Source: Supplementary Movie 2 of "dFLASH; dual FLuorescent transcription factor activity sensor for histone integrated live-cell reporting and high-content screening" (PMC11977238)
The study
The authors build a lentiviral, genome-integrated reporter of transcription factor activity for live human cells and test it on several pathways, including the progesterone receptor (PGR).

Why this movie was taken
It follows the reporter in individual cells at finer time resolution than the plate imaging used elsewhere. The cells are a clonal line of T47D (human, with high endogenous PGR) carrying the PGR version, mcdFLASH-PGR. Nuclear Tomato (magenta) is under a progesterone-responsive enhancer and minimal promoter; nuclear EGFP (green) is under a separate constitutive promoter on the same construct and is meant as an internal control. Overlap of the two colours appears white. The progestin R5020 (100 nM) was added immediately before imaging. Single panel, no untreated control shown; spinning disk confocal, 40x, maximum projection of a stack about 30 µm deep, one frame every 15 min for about 48 h. Clock at top left in h:min; scale bar 10 µm.

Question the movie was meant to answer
How do the Tomato and EGFP signals behave over time in individual cells after R5020 is added, and how alike are the cells?

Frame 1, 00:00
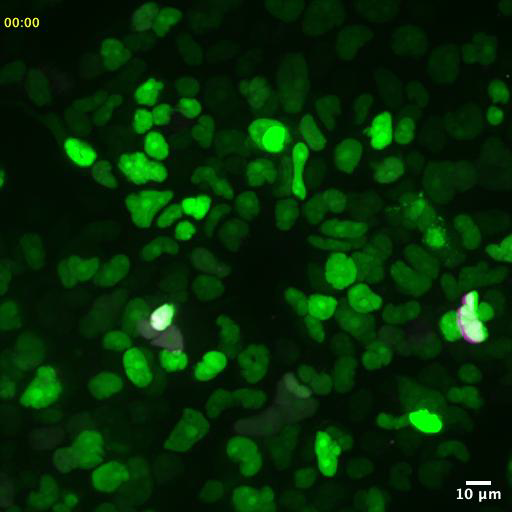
These T47D breast cancer cells carry their own abundant progesterone receptor (PGR), a transcription factor that turns hormone into gene expression. From other work, a progestin such as R5020 binds PGR and releases it from its chaperones; receptor dimers then bind progesterone response elements and recruit coactivators and RNA polymerase II. Here the integrated enhancer converts that activity into nuclear Tomato, which must be transcribed, translated, matured and imported, so it should trail receptor activation by hours and, if stable, accumulate rather than track moment-to-moment activity. EGFP, driven constitutively, is meant to show whether each cell's construct is expressed at all.

R5020 has only just been added, and the population is essentially at baseline: nearly all nuclei contain EGFP with little visible Tomato, so the enhancer is largely silent without hormone. A few nuclei already hold substantial Tomato alongside EGFP, and a few dimmer ones show both weakly. This is too early to be new reporter protein, so it probably reflects earlier or ligand-independent reporter activity, or autofluorescence in unhealthy cells.

EGFP itself varies widely between nuclei despite their clonal origin. Expression state, cell cycle and nuclear compaction could all contribute, as could cells stacked in the projection, so the control is not uniform even before the response.

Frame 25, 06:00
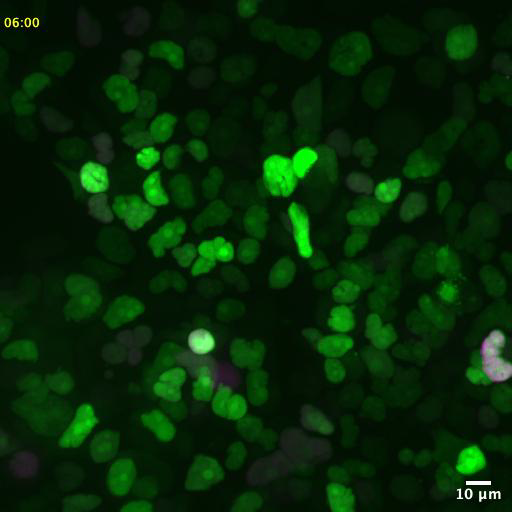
The PGR response is now emerging as new Tomato protein, in a scattered minority of cells. Through the first 3 h or so, Tomato barely changes apart from cells drifting into view. From about 4 to 5 h, weak nuclear Tomato appears in isolated nuclei and small clusters, and is clearer by 6 h. Receptor activation is known from other work to take minutes, so this lag probably reflects mRNA accumulation, translation and fluorophore maturation.

The early responders are not an EGFP-poor class: they span the same EGFP range as their silent neighbours, and one strongly EGFP-positive nucleus at the left is among them. Most nuclei still show mainly EGFP; differences in PGR level, chromatin state at the integrated construct or transcriptional bursting could stagger onset.

EGFP is already falling, by about a fifth over 6 h in most nuclei, including those without Tomato, so competition from an active enhancer is not needed to explain it. In the cell at the right edge that was Tomato-positive from the start, Tomato dips slightly and recovers from about 4:30 while EGFP drops by roughly 40%, so its shift toward Tomato so far owes more to lost EGFP than to induction.

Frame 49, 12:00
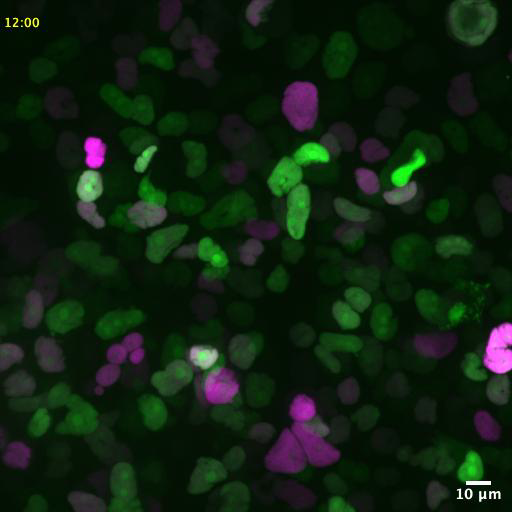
The PGR response has moved from onset to accumulation: cells that showed faint Tomato at 6 h keep adding it hour by hour, while new responders bring clear Tomato to roughly three nuclei in ten. The lobed nuclei at lower left, the broad nuclei at the bottom and the nucleus above the bright EGFP cell at upper left all shift from dim mixed signal to predominantly Tomato. This steady rise suggests sustained enhancer-driven synthesis outpacing loss, though at very different rates between cells. The initially positive cell at the right edge about doubles its Tomato to near saturation, so it too is being induced.

EGFP is not constant: it dims in nearly nine of ten nuclei that can be followed, by about a quarter over 6 h and equally in cells with and without Tomato. That pattern fits bleaching or a general fall in expression better than interference from the active neighbouring promoter. Two of the bright central nuclei turn paler as Tomato probably builds.

In one cell at right, EGFP gathers from about 8:30 into a compact, very bright body within or over a larger dim EGFP outline. This is concentration by a deforming, perhaps dying or engulfed, cell rather than new expression. Many nuclei still show little Tomato.

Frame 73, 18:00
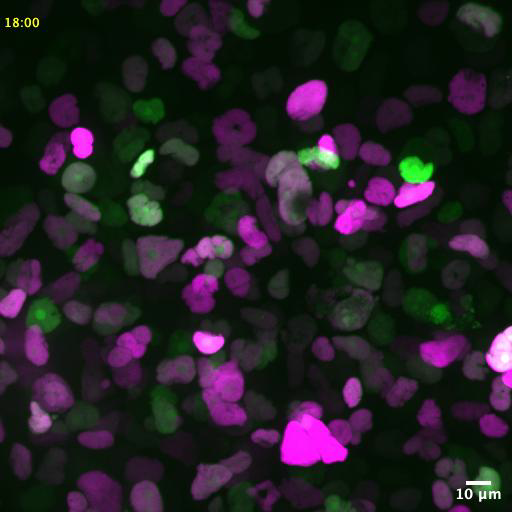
The PGR response has spread from a minority to about three quarters of nuclei, while early responders continue to accumulate Tomato. Nuclei that were dim at 12 h, such as those left of the central group, become clearly Tomato-positive over several hours, and the central EGFP-rich nuclei shift gradually to a mixed signal. Much of the earlier difference was therefore in timing or rate rather than an inability to respond. The broad pair at the bottom now appears display-saturated, hiding further increases, but some nuclei remain low in Tomato.

EGFP still falls in many cells, including the large nucleus near the top that gains little visible Tomato, though more slowly than before. In the strong early responder at the right edge it has turned round: its Tomato reached saturation near 11 h, and its EGFP then nearly doubles between about 12 and 18 h. The control promoter can therefore gain output in a cell where PGR is already strongly active.

Right of centre, two adjacent nuclei become mottled and condensed together at about 13:30 to 14:00, and by 15:00 their contents have spread into one granular outline with fragments nearby. This is probably a dying cell or pair, possibly binucleate or failing in mitosis, rather than a reporter response.

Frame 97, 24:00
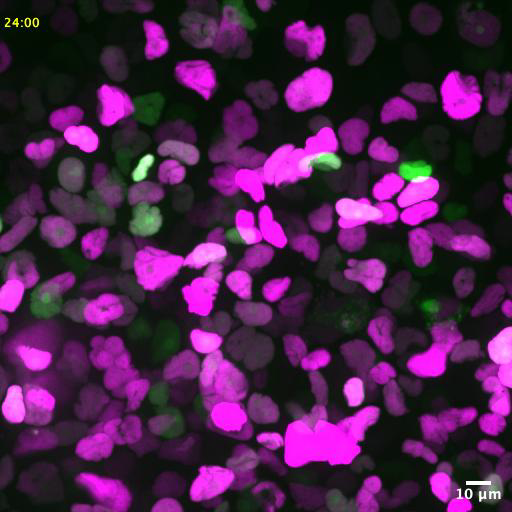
The PGR response is still building a day after hormone, with no clear plateau. The EGFP-rich central nuclei, mixed at 18 h, brighten in Tomato hour by hour until they are strongly Tomato-dominated, and the triangular nucleus left of centre goes from dim to near saturation. In other work, agonist-bound PGR is degraded by the proteasome and can be virtually undetectable when its transcriptional output peaks [PMC3446358]; here, Tomato production must still have exceeded its loss, through continuing transcription, persistent mRNA or both. Because Tomato is probably stable, this does not show that receptor activity itself is constant.

EGFP has now stopped falling. It passes through its lowest level at about 18 to 21 h, and more than half of the nuclei that can be followed then gain EGFP, including many with only moderate Tomato. Ongoing bleaching alone would not reverse in this way, so expression has probably risen.

The lobed nucleus beside the dying cell also converts from mixed to mainly Tomato, while that cell's remains fade, supporting death. The large nucleus near the top has gained weak Tomato, so it looks slow rather than unresponsive. The compact EGFP-bright nucleus at upper left is pale because it contains substantial Tomato as well. The spread remains wide, and display saturation hides its upper range.

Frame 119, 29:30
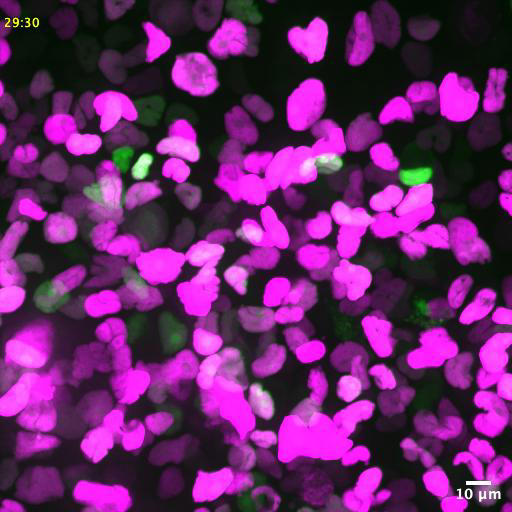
The PGR response now spreads mainly through late cells catching up, with strong Tomato output more than a day after R5020. The lobed nucleus beside the dying cell and the nucleus between its remains and the broad saturated pair climb from moderate to near saturation by about 27 to 28 h. Dim nuclei at the top and right edge follow, as does the curved, mixed nucleus at upper left. Tomato synthesis in these cells must still exceed its loss, though saturation hides any plateau in early responders.

EGFP is rising again in about three quarters of nuclei that can be followed, without a general loss of nuclear area. The heart-shaped nucleus at the top shows the order within one cell: its Tomato reaches saturation at about 25:30, and its EGFP then more than doubles by 29:30. The EGFP-bright nucleus at right gains only weak Tomato, suggesting its enhancer, or PGR itself, is poorly active despite an expressed construct.

Some losses are not regulatory: between 29:00 and 29:15 a lobed, mixed nucleus left of centre is abruptly replaced by a broad, faint, rounded body. Loss of nuclear boundary this fast fits envelope breakdown at mitosis, with both reporters diluted into the whole cell, better than gradual fading or reduced synthesis.

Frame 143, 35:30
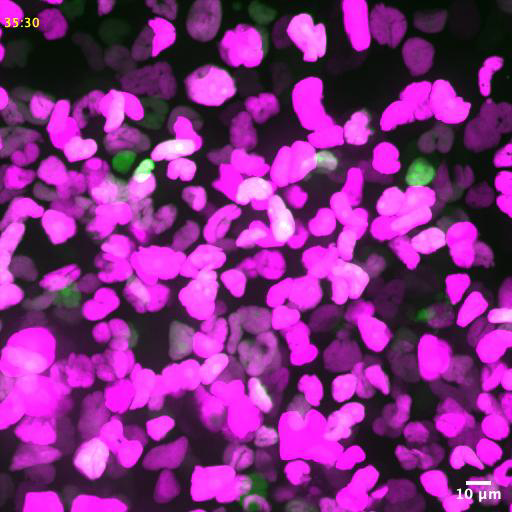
Tomato output keeps spreading 35 h after hormone, and the return of EGFP becomes conspicuous in some strong responders. The lower nucleus of the central group and the elongated one below it turn progressively paler from about 31 h, and the heart-shaped nucleus at the top continues to do so. Because their Tomato was already near saturation, this paling mostly reports more EGFP. The broad pair at the bottom, saturated in Tomato for far longer, stays low in EGFP, so intense Tomato does not simply spill into the EGFP signal. EGFP rising where Tomato is high argues against promoter competition as a general rule. Rising overall expression or enhancer influence on the neighbouring promoter could explain it.

Late cells still catch up: the curved nucleus left of the elongated one brightens steadily in Tomato, and the triangular EGFP nucleus left of the lower centre becomes mixed.

The EGFP-bright nucleus at right expands and dims around 33 h with only weak Tomato, supporting compaction as part of its brightness. The faint rounded body seen at 29:30 divides into two similar, mixed nuclei by about 30:30, confirming mitosis. Right of the upper centre, a nucleus becomes mottled at about 31 to 32 h, then shrunken and jagged by 34 h, probably an ailing cell.

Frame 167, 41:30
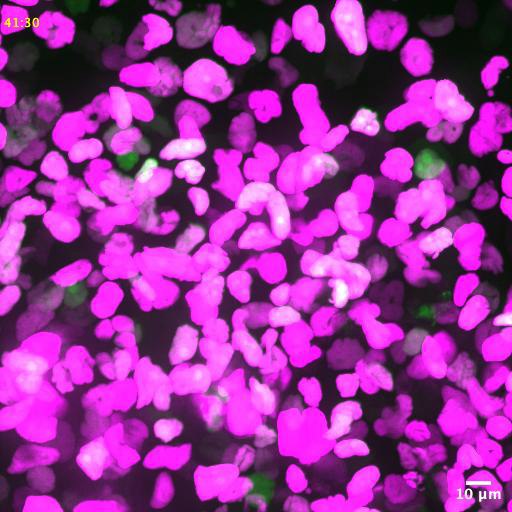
PGR-driven Tomato output is still recruiting late cells about 40 h after R5020, so slow onset continues to explain much of the remaining spread. The triangular nucleus left of the lower centre, mixed at 35:30, becomes strongly Tomato-positive by 41:30. The dim nuclei just right of it and those at the upper right edge also climb. Synthesis or surviving mRNA still outpaces Tomato loss there.

A few nuclei keep EGFP with no clear Tomato, notably one beside the compact bright nucleus at upper left and one at the bottom. Their construct is expressed, so they probably lack effective PGR signalling or an accessible enhancer.

EGFP changes in both directions. The tall nucleus at the top is the slow nucleus that had barely responded at 24 h; its Tomato saturated only near 32 h, and its EGFP now roughly triples. A dim nucleus left of the central group also pales, while the heart-shaped nucleus loses about a quarter of its EGFP signal, so the rise is reversible in at least that cell.

The irregular nucleus right of the upper centre keeps shrinking, by about a quarter in area, as its EGFP signal rises by about two thirds. Condensation thus accounts for part of its whitening; with its jagged outline it is probably a dying cell.

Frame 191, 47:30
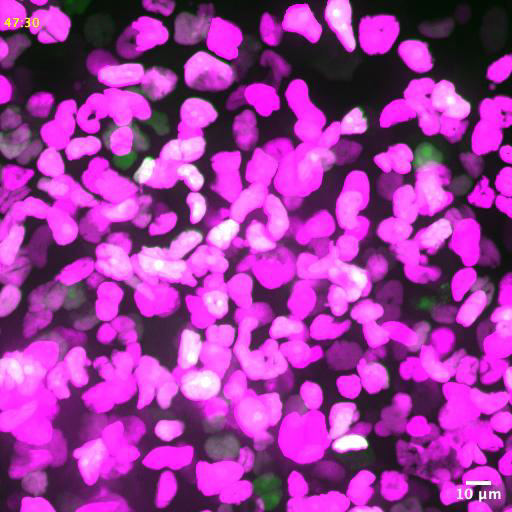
By two days after R5020, the main change is in the supposedly constitutive arm: EGFP continues to rise in many cells whose Tomato is already saturated. The nucleus below the left limb of the central arch about doubles its EGFP from 43:30 to 47:30, and the elongated group to its left and a rounded nucleus at lower centre pale over several hours. The nucleus right of the broad saturated pair turns almost white, with EGFP up about 2.5-fold by 46:15 while its area falls by only about a fifth, so compaction explains little of the gain. Continued PGR activity spreading to the neighbouring promoter, or a general rise in expression, could explain this; without untreated cells they cannot be separated.

EGFP-positive nuclei with no clear Tomato persist at upper left and bottom, and the one at right has only a weak signal, so not every cell responds strongly within 48 h.

Some cells are being lost. At lower right, Tomato spreads within 15 min, at about 42:45, into a granular, hole-filled patch beside older fragments, probably a dying cell. Tomato-filled beads beneath the arch between about 42:30 and 45:00 look like cell fragments too. The whitened nucleus right of upper centre stays single and compact, which fits death better than mitosis.

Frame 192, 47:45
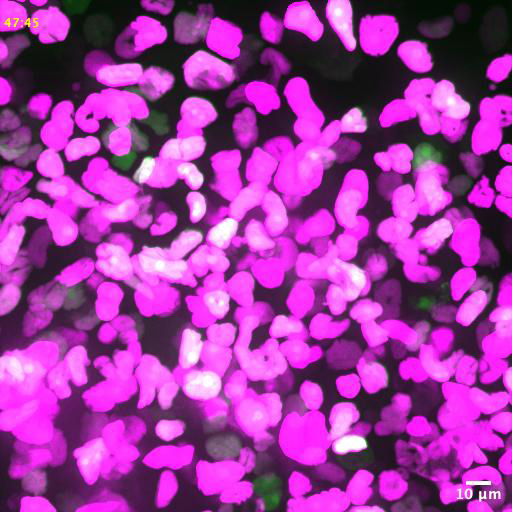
The PGR reporter state is essentially unchanged over these last 15 min, as expected for proteins that build up over hours. Saturated cells stay saturated, EGFP-rich cells such as the one below the left limb of the central arch stay pale, and the few EGFP-positive, Tomato-poor nuclei persist. The movie therefore ends with most cells having responded but still very unequal. Saturation prevents judging whether strong responders have reached a plateau.

The one clear change is structural, just beneath the arch. A rounded, diffuse Tomato-filled body, which had spread over a compact bright nucleus during the preceding half hour, moves up and to the right, so that the compact nucleus beneath is seen again, little changed. Two overlapping cells best explain this. The rounded body replaces a granular, irregular neighbour within about 30 min, too fast for new synthesis, so Tomato has probably escaped that cell's nucleus into its cytoplasm through envelope breakdown in mitosis or membrane damage. No separated daughters or fragments are visible, so these remain unresolved.

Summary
In these T47D cells, PGR bound to R5020 is expected to activate the integrated enhancer and drive nuclear Tomato, while a separate promoter drives EGFP. At 00:00 nearly all nuclei carry mainly EGFP; a few already contain Tomato. Tomato first becomes visible in scattered cells at about 4–5 h, a lag probably set by transcription, translation and fluorophore maturation. Clear Tomato is present in roughly 30% of nuclei at 12 h and 75% at 18 h, and late cells still join at 24–41 h. Because Tomato is probably stable, its level reads accumulated PGR output rather than current receptor activity. EGFP falls from the outset in most cells, with or without Tomato, reaches its lowest level at about 18–24 h, then recovers to about its starting level by 47:30; some individual strong responders gain several-fold. At 47:45 most nuclei are strongly Tomato-positive, about 70% at display saturation, but a few still show mainly EGFP. Cell death, at least one mitosis, movement and crowding in the projected stack also alter individual signals.

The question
The movie answers this partly. Tomato clearly rises over many hours in most cells, as frames 00:00, 12:00, 29:30 and 41:30 show. Cells differ greatly in onset and rate: at 12:00 strong responders lie beside EGFP-dominated nuclei, and some of those convert a day later, so much of the difference is timing. A few remain Tomato-poor at 47:45. EGFP is neither uniform nor constant: it falls for most of the first day and rises for most of the second, so a Tomato/EGFP ratio exaggerates early induction and understates late induction. Saturation hides plateaus and the final spread, while overlap limits tracking. Without an untreated control, the movie cannot assign the changes specifically to R5020 or separate EGFP regulation fully from imaging effects.

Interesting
EGFP returns in cells already rich in Tomato, and in individual nuclei it often follows their own Tomato saturation: from about 12 h in the earliest responder at the right edge, 25:30 in the heart-shaped nucleus and 35 h in the slow, tall nucleus at the top. Several show no obvious shrinkage, and the broad saturated pair stays low in EGFP, so spill-over from Tomato is unlikely. PGR activity may spread to the neighbouring promoter, or overall expression may increase; many moderately Tomato-positive cells rise too. In the study's companion movie of HEK293T HIF reporter cells, nuclear EGFP declines without such a recovery as Tomato rises, although the cell type and perhaps the settings differ. I am confident of the rise, unsure of its cause. Test with vehicle, a PGR antagonist, enhancer-deleted constructs and EGFP at a separate locus, using unsaturated imaging.

A few nuclei keep EGFP but gain little Tomato for as long as they can be followed, such as those at upper left and bottom. They may lack PGR or have a silenced enhancer. I am moderately sure they persist. Sort them, stain for PGR, measure endogenous target genes and enhancer accessibility, then regrow and rechallenge them.

Some adjacent nuclei respond alike, including the broad pair at the bottom at 12:00. Sisters may inherit PGR level or chromatin state, though shared surroundings or a binucleate cell could explain it. My confidence is low. Track lineages from before hormone and compare sisters with unrelated neighbours, with a membrane marker.

